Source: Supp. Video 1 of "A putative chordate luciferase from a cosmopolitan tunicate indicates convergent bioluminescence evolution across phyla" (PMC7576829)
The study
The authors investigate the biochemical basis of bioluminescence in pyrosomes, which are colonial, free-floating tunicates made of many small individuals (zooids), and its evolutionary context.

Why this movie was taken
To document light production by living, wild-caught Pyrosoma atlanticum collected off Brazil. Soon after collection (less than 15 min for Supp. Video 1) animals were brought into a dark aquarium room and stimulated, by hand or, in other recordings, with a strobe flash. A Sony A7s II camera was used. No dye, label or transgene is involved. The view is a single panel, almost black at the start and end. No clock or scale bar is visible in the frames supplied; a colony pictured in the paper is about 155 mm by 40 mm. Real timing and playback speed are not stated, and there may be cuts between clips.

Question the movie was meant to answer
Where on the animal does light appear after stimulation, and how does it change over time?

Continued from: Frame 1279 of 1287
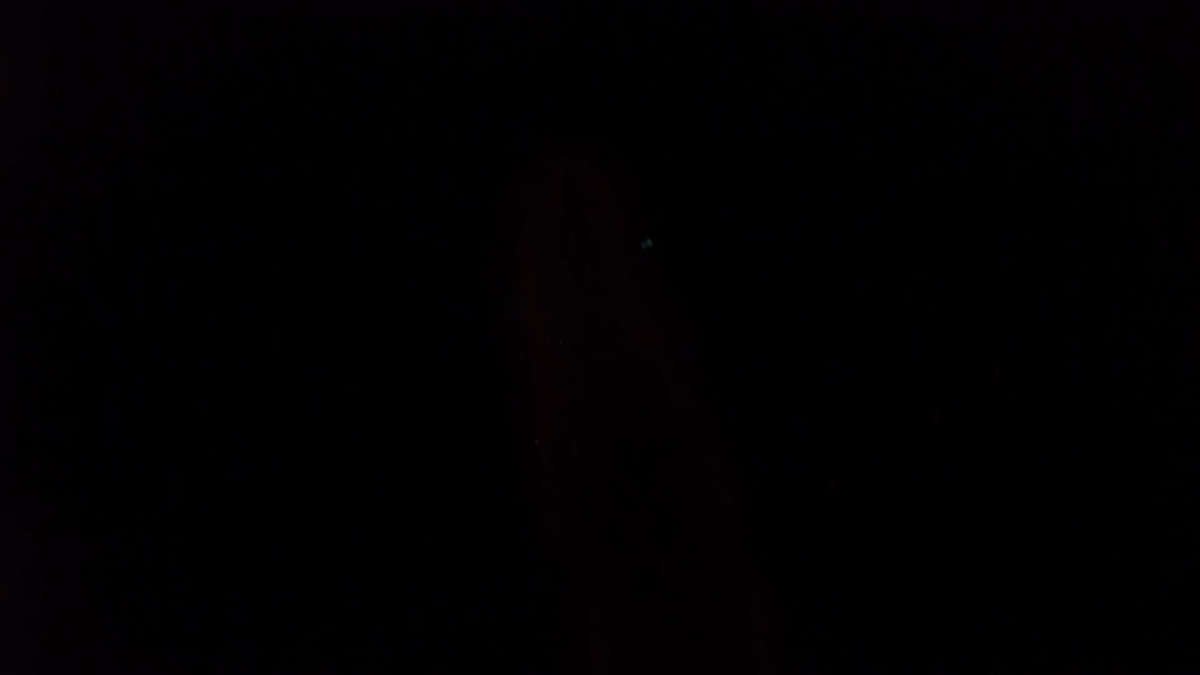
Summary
Each zooid in a pyrosome's tubular colony is known to carry paired light organs near its oral siphon, so the colony glows as many separate sources, often seen here as close twos. The movie is four clips separated by fades or cuts; true timing and filming order are unknown, so times are frame numbers. Organ patterns show that the first, third and fourth clips are of one colony; the second could not be matched. In the first (1 to about 328), zooids lit in scattered clusters, spread loosely outward, then filled the visible wall and stayed lit. In the second (about 337–484), they were recruited from two separated regions. The third (about 502–787) opened already glowing; zooids shut down unevenly over roughly 100 frames, then most relit within about 20 frames from about 661. In the fourth (about 796–1287), lighting advanced toward the tapered end while zooids behind went dark, and the final shutdown was patchy. No nerves are thought to link zooids, and in other work more zooids were recruited as luminescence grew [PMC9723572], so light may relay excitation; handling could also explain these patterns. The chemistry cannot be read from the movie.

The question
The movie answers partly. Light appears in discrete organs along the flanks and across the wall, not as a uniform body glow (481, 778, 799). It can begin locally and spread by recruitment (up to 163–325 and 337–481), appear almost colony-wide (661–724), or move along the tube (814–1060). Individual zooids then stop at different times (550–645, 860–1270), and most can relight (661–724). One stretch of the fourth clip was mostly lit from about 870 to 1180. Stimulation was almost certainly by hand but is never seen, so neither its site nor the delay to light can be given. Two clips open already lit, fades hide the ends of the first, second and third, and playback speed is unknown, so true durations and speeds cannot be measured.

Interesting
First, in the fourth clip none of about 425 organs that went dark in view was seen to relight, though neighbours still glowed; in the third clip almost all that went dark (138 of 143) relit within about 75 frames. As this is one colony, the difference lies in its state or the stimulus, not between animals. Zooids may become refractory after excitation and then recover, which would keep a relayed wave moving one way. Confidence is low to moderate, because stimulus strength is unknown. Paired flashes at varied intervals, with photometry of single organs, would test it.

Second, this one colony gave a local start with loose spread, a nearly simultaneous relighting and a travelling wave, while the second clip started from two foci. In the paper's separate flash-stimulated recording, organs were already lit across the wall in the first dark frames, so a shared stimulus can produce the simultaneous form. In the third clip the stray light on the body rose about ten frames before relighting, which may be connected. The patterns are clear, their cause is not. Touching one controlled site, with an opaque or a transparent barrier between colony regions, would separate optical from mechanical spread.

Third, many organs appear as bright rings, some remaining so while they brighten. Emitting cells may concentrate at the rim, or flattened organs may look ring-like when face-on. Confidence is moderate that defocus is not the whole cause. Magnified live imaging, then sections labelled for luciferase and bacteria, would locate the source.

